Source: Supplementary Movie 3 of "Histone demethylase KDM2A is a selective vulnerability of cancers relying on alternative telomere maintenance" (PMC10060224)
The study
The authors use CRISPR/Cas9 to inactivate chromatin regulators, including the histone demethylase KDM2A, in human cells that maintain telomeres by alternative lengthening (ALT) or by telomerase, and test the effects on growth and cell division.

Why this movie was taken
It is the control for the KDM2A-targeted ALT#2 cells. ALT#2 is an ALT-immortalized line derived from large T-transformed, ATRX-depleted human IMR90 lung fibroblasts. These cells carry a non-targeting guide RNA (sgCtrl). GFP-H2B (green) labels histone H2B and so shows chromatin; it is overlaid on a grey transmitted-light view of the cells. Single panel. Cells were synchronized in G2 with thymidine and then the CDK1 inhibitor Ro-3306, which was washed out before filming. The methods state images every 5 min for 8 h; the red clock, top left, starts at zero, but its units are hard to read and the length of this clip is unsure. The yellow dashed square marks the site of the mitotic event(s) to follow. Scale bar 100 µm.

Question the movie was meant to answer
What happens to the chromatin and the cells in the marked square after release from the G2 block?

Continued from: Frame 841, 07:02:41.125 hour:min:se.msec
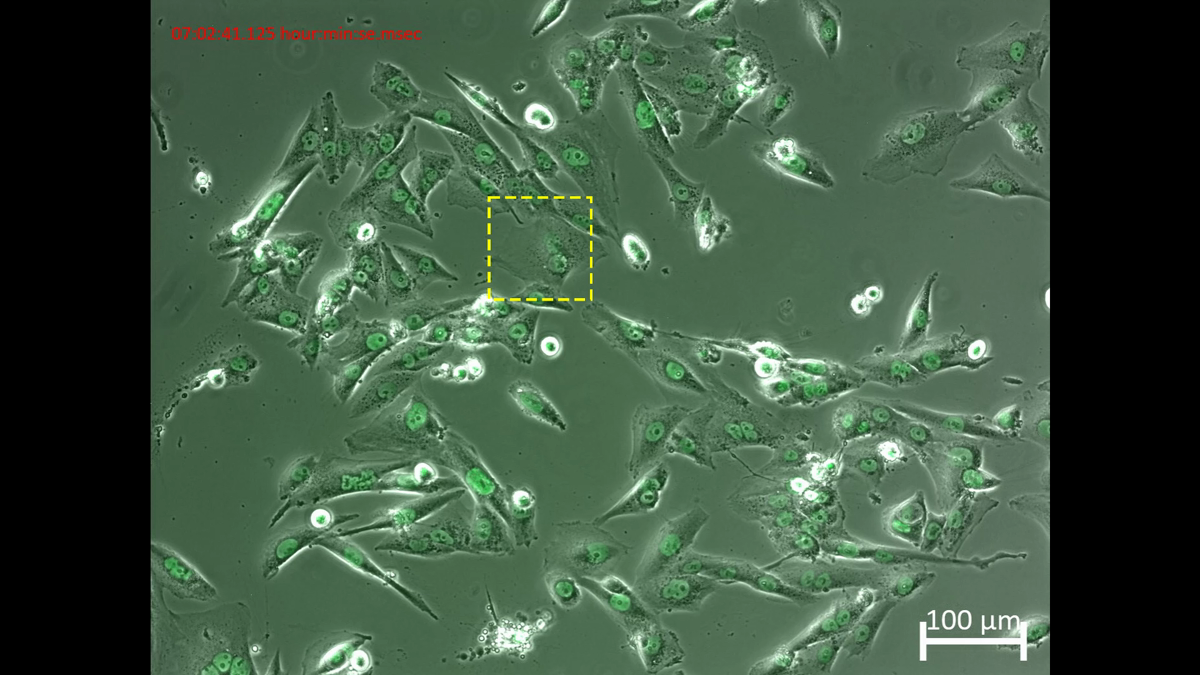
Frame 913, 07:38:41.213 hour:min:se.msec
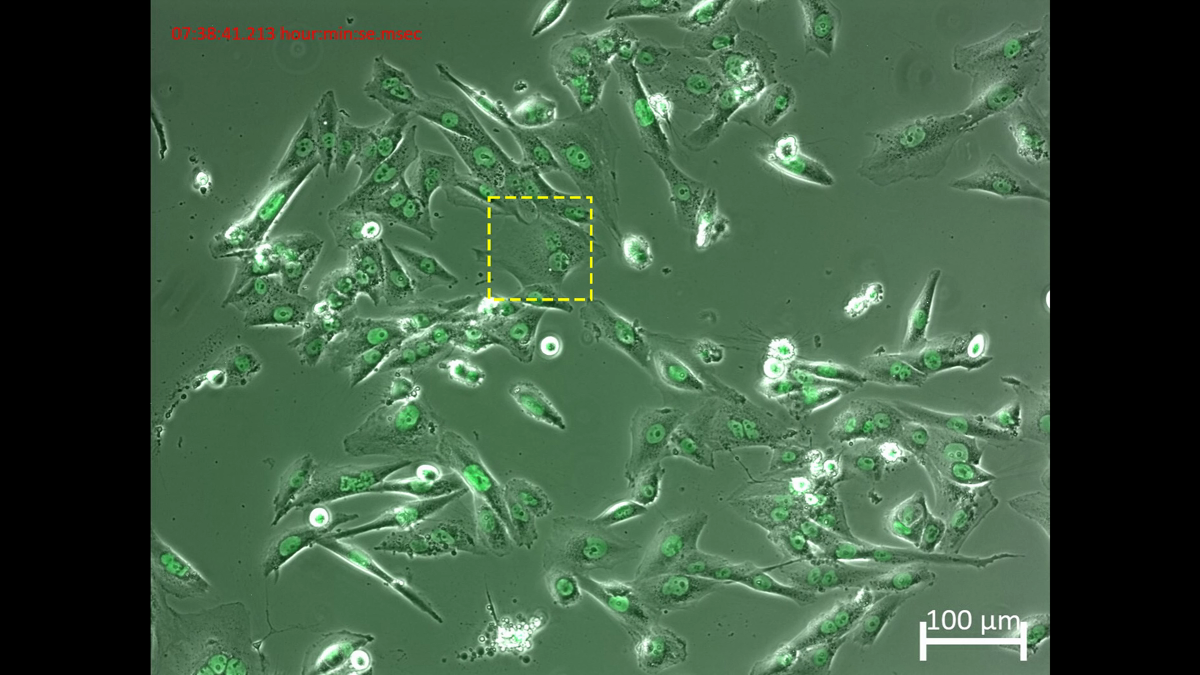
The marked cell is completing its return to interphase, and its nuclei are becoming easier to read. Within the thin, stable lamella, GFP-H2B now resolves into a round nucleus with nucleolus-like gaps and a patchier nucleus just above it. Their areas are similar, roughly 270 and 300 µm², as are their GFP-H2B totals, so the chromatin appears to have been shared about evenly. No boundary is visible between them, so one binucleate cell looks likelier than two overlapping daughters.

The cell above the square began flattening after about 7:08 and spread into one polygonal body, strengthening the case for furrow regression. Right of the square, the oval body roughens at its edge, perhaps starting to respread, and has not visibly separated into daughters. Below the square, the knobbly chain draws together into one compact body with two touching GFP-H2B masses, another division that seems to be reversing.

The triangular right-hand cell finished withdrawing by about 7:14, leaving thin retraction fibres and a knobbly sphere. A slender cell at upper centre also balled up within minutes and stayed ragged. Both fit late mitotic rounding or death. The isolated right-hand pair blebs again, so its cortex had not settled. The remaining sphere below the square still holds one chromatin mass.

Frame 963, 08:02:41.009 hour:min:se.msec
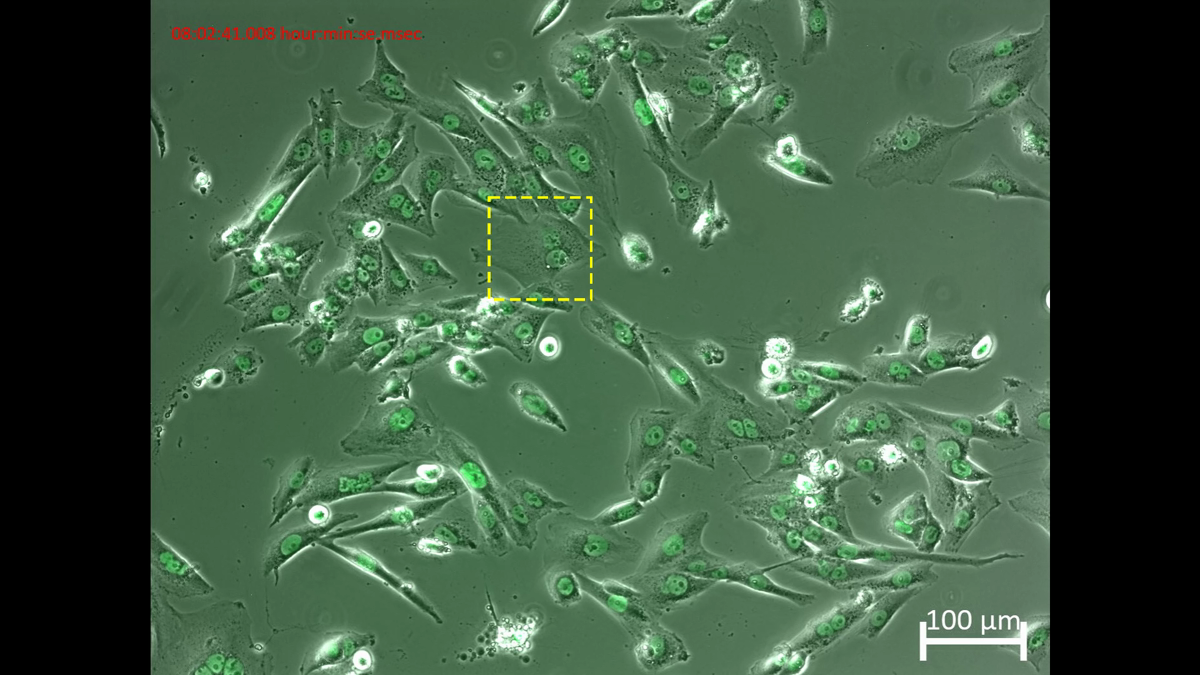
The marked cell is stably back in interphase: its thin lamella barely moves over these 24 clock minutes, so adhesion has been rebuilt. Two GFP-H2B bodies of similar size touch inside a single outline. One is a round nucleus with nucleolus-like gaps; the other has a more lobed, patchy edge, which envelopes re-forming around incompletely gathered chromosomes could produce. A binucleate cell left by a regressed furrow is the likeliest outcome, with two overlapping daughters less likely. Control ALT#2 division is therefore not flawless.

The cell above the square now lies flat as one body with its GFP-H2B in several lobes, and the cell below that had split is a single body with two touching chromatin masses. Neither shows a boundary between daughters.

In the lower-left group, a flat cell lost its adhesions within about three minutes and turned ragged, then shrank into a compact refractile body without dividing; death seems likelier than mitosis. A slender right-hand cell shortened abruptly after about 7:59, through tail retraction or late rounding.

The isolated right-hand pair stays knobbly, and the remaining sphere below the square still holds one chromatin mass, more than six and a half hours after it rounded.

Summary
CDK1 washout allows condensation, nuclear disassembly and rounding; the spindle checkpoint then holds cohesin until chromosomes attach, after which chromatids separate, a furrow forms and CDK1 activity falls. In this movie, entry was staggered and many cells stayed flat. The marked cell, in interphase with visible nucleoli at 0:00, rounded between 0:56 and 0:59. By 1:35 its GFP-H2B formed one compact mass, which persisted to 3:32. At 3:35 it was elongated with two chromatin masses, so anaphase had begun. It blebbed, stood as two lobes with one mass each by 3:50, and flattened from 4:14. A seam between the halves disappeared between about 5:17 and 5:29, and by 8:02 one broad, thin body held two touching nuclei of similar size. Other cells furrowed sooner, the first at 1:17–1:23, or much later, such as the sphere below the square at about 6:29. Several pairs merged again, some cells probably died, and at least one sphere never divided.

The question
Largely answered. The marked cell condenses its chromatin, waits about two and a half hours, separates it into two nearly equal masses, furrows, survives and respreads. The frames at 0:00, 1:35, 3:35, 3:50, 5:17 and 8:02 show this course. Cytokinesis probably did not finish: the seam is lost and no boundary returns, so a binucleate cell is likelier than two daughters, though overlap is not excluded. Weak GFP-H2B signal between the masses at 3:35–3:38 leaves lagging or bridging chromatin possible. In the companion KDM2A-targeted ALT#2 movie, the marked cell was round with scattered, spiky chromatin from about 0:30 to past 3:00, then blebbed violently and broke up. That contrast fits a role for KDM2A in reaching orderly anaphase, but one marked cell in each movie cannot establish it.

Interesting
Cytokinesis often fails in these controls. Besides the marked cell, the pairs above, right of and left of the square, the cell below it, one upper-left pair and one right-hand pair all lost their waist and became one body. In the two best-seen cases the waist shallowed stepwise from 6:26 to 7:02, which favours furrow regression over overlap; moderate to high confidence. Chromatin caught in the furrow is one candidate cause, since failure of the checkpoint that handles it leaves binucleate cells (PMC5192180). Weak adhesion is another: human fibroblasts without integrin signals stall in abscission (PMC5823655). Test with membrane, midbody and bridge markers, and on unsynchronized cells.

Mitosis was strikingly slow: the sphere below the square was round by 1:35 and undivided at 8:02. In the IMR90-T control movie the marked cell shows a sharp metaphase plate at about 1:00 and has split some 15 minutes later, so a plate can be resolved with this imaging, and its absence in the marked ALT#2 cell probably reflects poor alignment or a face-on view. Checkpoint arrest, ATRX loss, drug release or light damage could explain the delay; high confidence in delay, low in cause. Test with cyclin B and spindle reporters, brief Mps1 inhibition and ATRX rescue.

Multilobed nuclei may be tolerated. A flat lower-left cell already had clustered lobes at 0:00, so they predate release, and it was still adherent at 8:02. T-antigen's disabling of p53 and RB could permit survival, and the failed divisions seen here could be one source of such nuclei; confident about the lobes, less about the cause. Test with lamin and centromere staining and longer lineage tracking.

